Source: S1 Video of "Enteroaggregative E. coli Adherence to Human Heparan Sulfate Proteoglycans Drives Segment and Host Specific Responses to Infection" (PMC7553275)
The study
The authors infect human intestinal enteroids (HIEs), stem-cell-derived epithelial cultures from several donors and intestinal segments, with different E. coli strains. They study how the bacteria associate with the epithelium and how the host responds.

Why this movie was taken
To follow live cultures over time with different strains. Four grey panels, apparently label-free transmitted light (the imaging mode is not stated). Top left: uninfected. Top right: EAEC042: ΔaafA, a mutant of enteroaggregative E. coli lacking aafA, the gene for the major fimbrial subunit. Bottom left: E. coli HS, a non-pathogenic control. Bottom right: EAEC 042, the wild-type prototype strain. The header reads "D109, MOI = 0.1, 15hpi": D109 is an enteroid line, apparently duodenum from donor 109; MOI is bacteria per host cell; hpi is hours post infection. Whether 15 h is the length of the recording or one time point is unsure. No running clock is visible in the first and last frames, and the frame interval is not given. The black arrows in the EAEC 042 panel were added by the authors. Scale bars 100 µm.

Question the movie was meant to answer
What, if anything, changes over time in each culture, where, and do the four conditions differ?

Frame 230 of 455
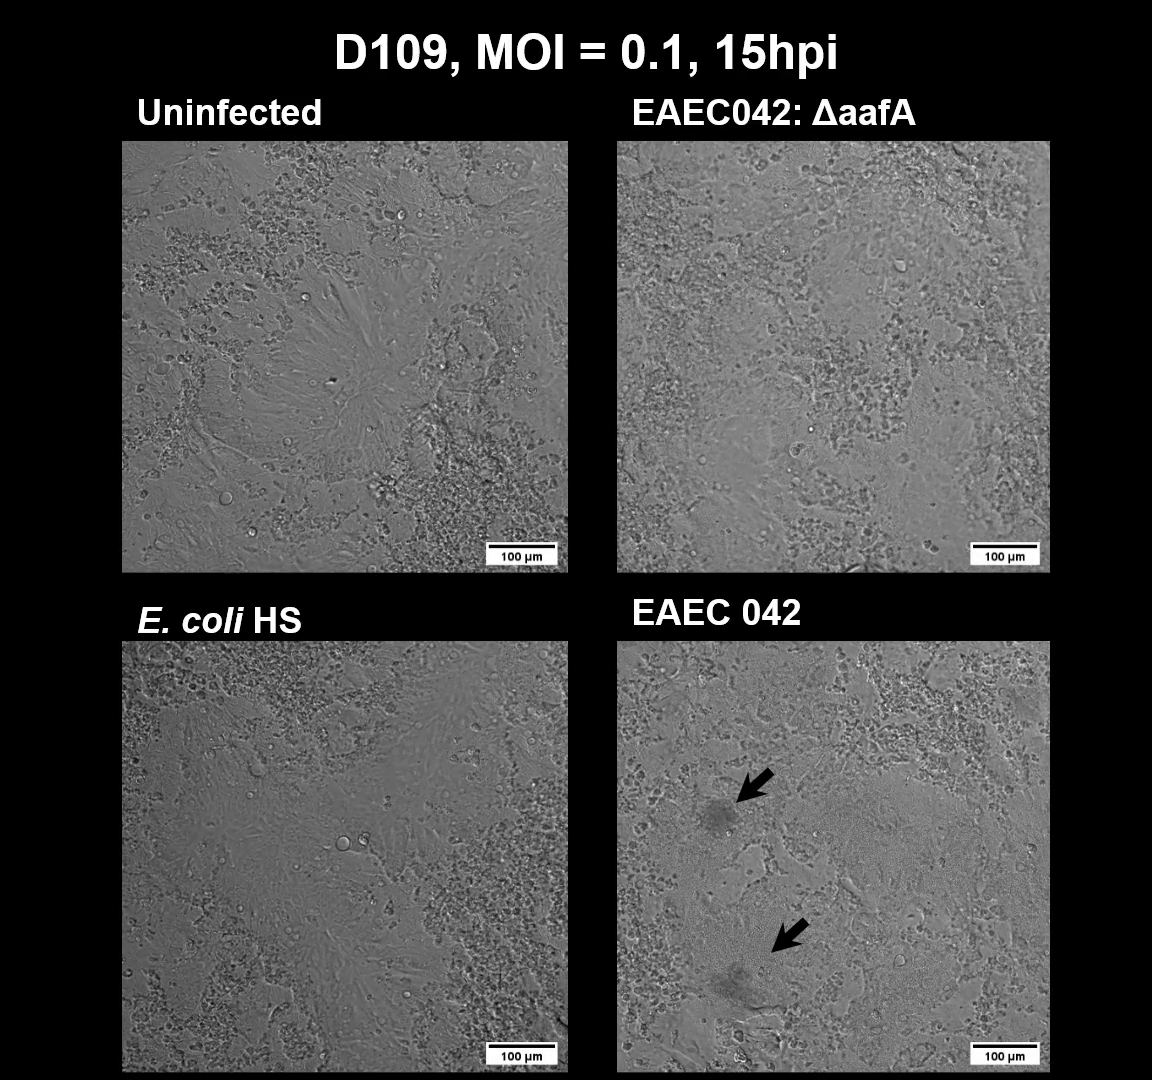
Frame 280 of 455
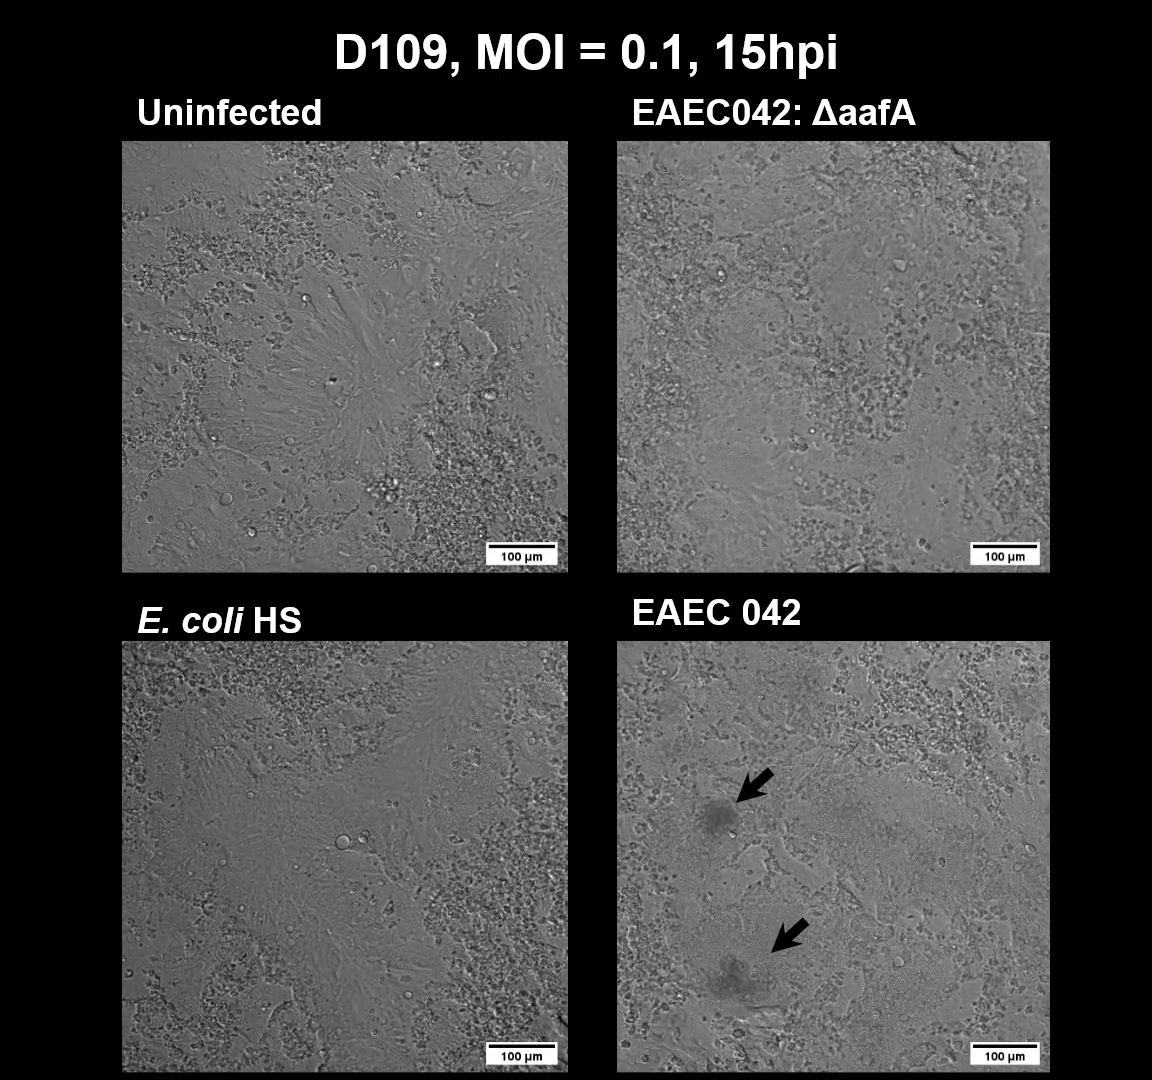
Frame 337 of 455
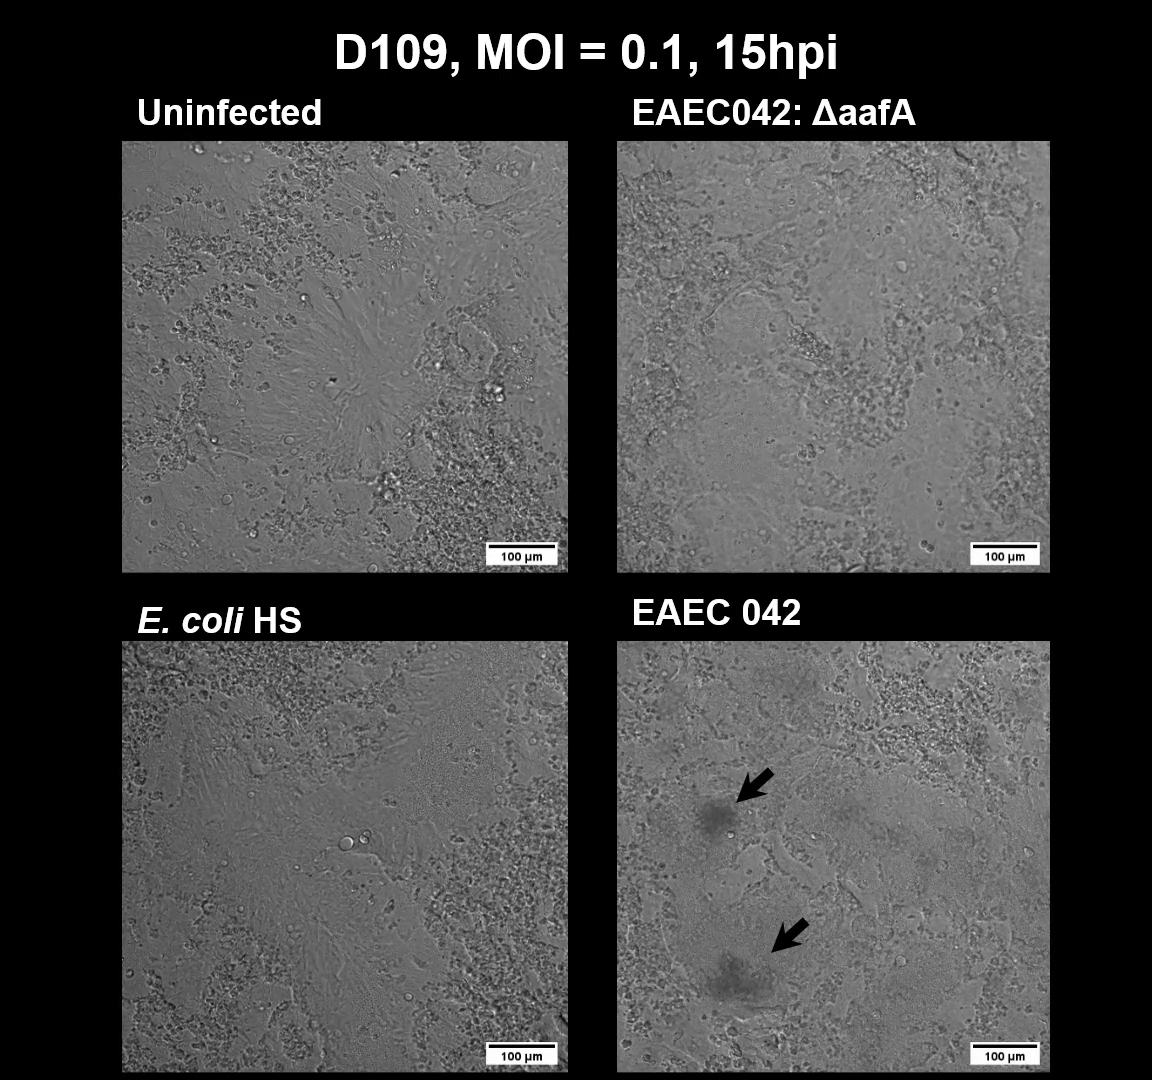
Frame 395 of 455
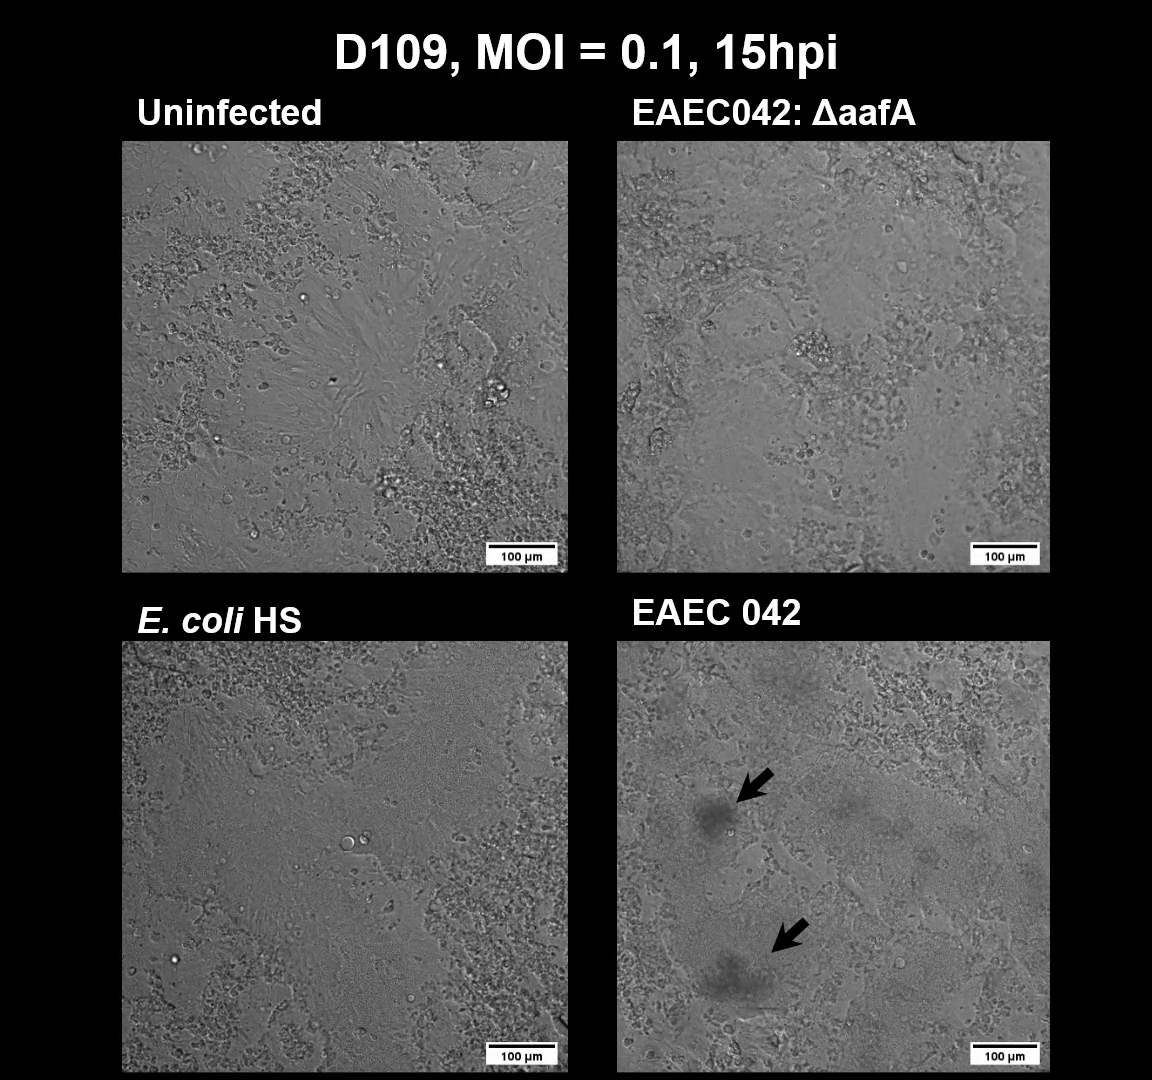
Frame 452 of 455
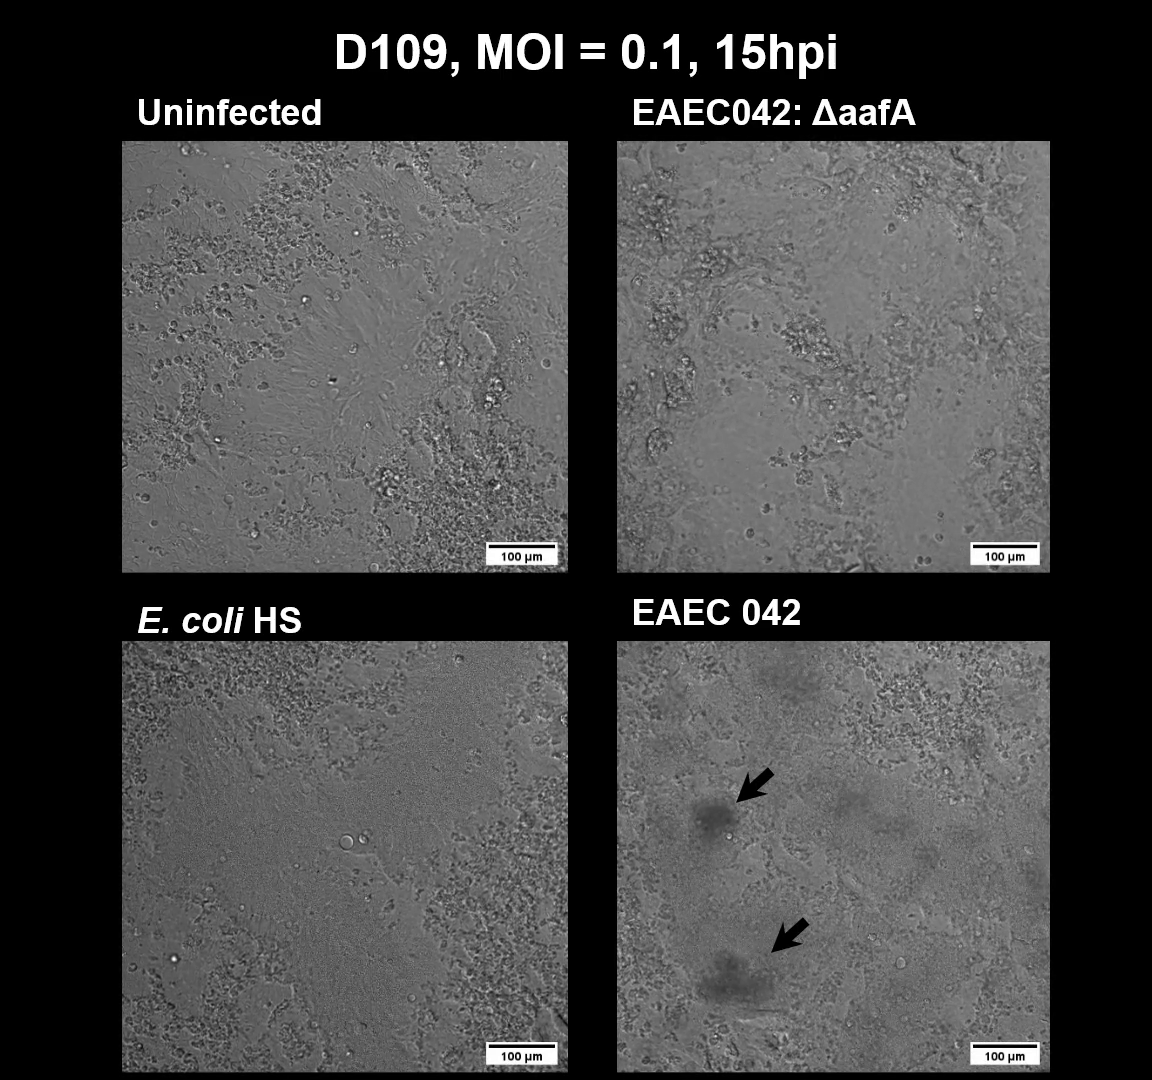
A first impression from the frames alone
A second generation of wild-type patches follows the two founder aggregates and keeps darkening as they slow. Frames: dense patches emerge at the two arrows between about frames 115 and 173. Fainter patches appear from about frame 200, mostly stay in place, and are more distinct by frames 312-455. Knowledge: AAF/II fimbriae hold EAEC to host surfaces and to each other. Inference: late patches could be seeded by bacteria shed from the first masses, be local thickenings of an existing thin layer, or be independent founders that settled later. These are different modes of colonisation, and the background explains neither the order nor the delay.

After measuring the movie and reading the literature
Some late bacterial patches follow an early film
Faint dark patches do appear late in the wild-type culture, and at 6 of 15 of them a fine moving grain, probably a thin film of bacteria, was already there about when the two big clumps were first becoming visible, so those six need not be the clumps' offspring; the other nine cannot settle the question.

Two things must be said first. The tests that would settle where the late patches come from, labelled mixed strains or washing, cannot be run on one unlabelled movie. And the one spatial test I could run failed: early grain does not predict final darkening once tissue texture is controlled (partial 0.10, p 0.38), and the smooth-tissue version (0.40, p 0.05) has an uninfected counterpart (0.28, p 0.01).

The first reader's sightings hold. Two arrowed masses of wild-type EAEC darken first, reaching 0.03 above local background at frames 113-121 and about 0.5 in all. All 15 further patches pass the 0.05 level later, at frames 177-288. The masses slow to about half their peak rate, while the five strongest late patches still gain 0.06-0.08 per 100 frames. Few points cross the same level in uninfected (3 of 224) or HS (12 of 224) cultures; the mutant's 36 go with dimming and host-cell clumping. Dark onset over the field is one broad hump, so no distinct second generation is seen.

A finer signal bears on seeding. A moving grain, probably bacteria, spreads over smooth parts of the wild-type sheet. At 6 of 15 late patches it is present by frames 76-98, before the masses reach 0.03, though roughly when they pass a lower 0.02 level (frames 86-94). At 2 of 15 it comes later, and 7 of 15 are unreadable. Across smooth grid cells grain precedes darkening in 71 of 71 with both, but it is the more sensitive measure, and 47 of 74 cells gained grain after frame 113. Onset does not grow later with distance from the masses. HS also gains grain, mostly late, in 165 of 259 smooth cells, yet only 20 of those darken, so a film alone does not make patches.

For those six patches, thickening of a separately settled film is the best reading, about 60%. Shedding from the masses stays possible for the rest, and free, well-mixed bacteria would leave no distance trend. At matched darkening late patches double in 53-172 frames against 31-39, so they are not simply delayed copies; shadow is uncalibrated.

The paper reports upward outgrowth from the binding point and nothing on film or order. The figures opened (1, 3-6, S6, S7) show fixed samples, molecular data or a model. The group's earlier paper describes balls and sheets in fixed duodenal cultures. Only the live order, in one field, is added.

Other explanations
1. Shedding from the two clumps (about 20%). For: 15 of 15 patches darken later; 47 of 74 grain cells appear after fr 113; 2 of 15 patches got grain after the founders and lie near them; founders are present at the 0.02 level by fr 86-94. Against: 6 of 15 patches have grain by fr 76-98; no delay with distance for grain (rho -0.12) or dark onset (rho 0.05); across 15 picked sites farther ones darken earlier (rho -0.55, p 0.04). Seeding from clumps too thin to see, from outside the field, or by well-mixed free bacteria would leave no distance trend and is not excluded.
2. Independent founders settled with fewer cells (about 15%). At matched local darkening founders double in 31-39 frames and the 15 late patches in 53-172, so identical growth with a time shift does not fit; different local growth would. It overlaps with the film account.
3. Material out of focus above the sheet, or illumination (about 5% as sole cause). Fine texture blurs late (grain about 11 to 4 at one site) and the panel darkens, so some shadow is probably above focus, as upward growth predicts. Three other panels lack such shadows.
4. Host-cell change. dAafA shows clumping and 36/224 crossings; WT shadows are amorphous and several lie over smooth cells. Not excluded for patches on lumpy tissue.

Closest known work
Nearest: PMC5821088 (opened), same group. EAEC 042 on duodenal monolayers, fixed at 3 h, MOI 10: donor 109 gives multilayer 'balls' of several hundred bacteria, and sheet-like and microcolony patterns are both scored. Same: balls and sheets as known forms. Left as new: only a live time order in one field, with grain first and slower darkening at 6 of 15 late sites.
PMC7553275 (opened): the same movie; outgrowth from the binding point.
PMC5863034 (passages): 042 biofilm on glass mixes single cells, small aggregates and microcolonies; no epithelium, not live.
PMC5507559 (passages): Citrobacter microcolonies in mice are clonal and founded early; same question, other species and system.
PMC5383330 (abstract only): Neisseria microcolony dispersal gives access to new sites; a model for shedding.

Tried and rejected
Withdrawn on recheck: early grain predicting final darkening (rho 0.39) falls to 0.10, p 0.38, once tissue texture is controlled, and the smooth-only result (0.40, p 0.05) has an uninfected counterpart (0.28, p 0.01). Narrowed: 'bacteria settled widely and early', since 47 of 74 smooth cells gained grain after fr 113; 'before the founders are dark', since founders pass 0.02 at fr 86/94. Left-column panel bounds wrong in a check, redone in a check. Shedding with distance: no trend. Frame repeats and drift do not explain the result. Threshold check, smooth cells crossing before fr 200 at 1.4x and 1.7x: WT 76 and 63 of 88, uninfected 6 and 1 of 229, dAafA 12 and 4 of 144, HS 25 and 9 of 259. Rates stay in frames because the interval is not documented.

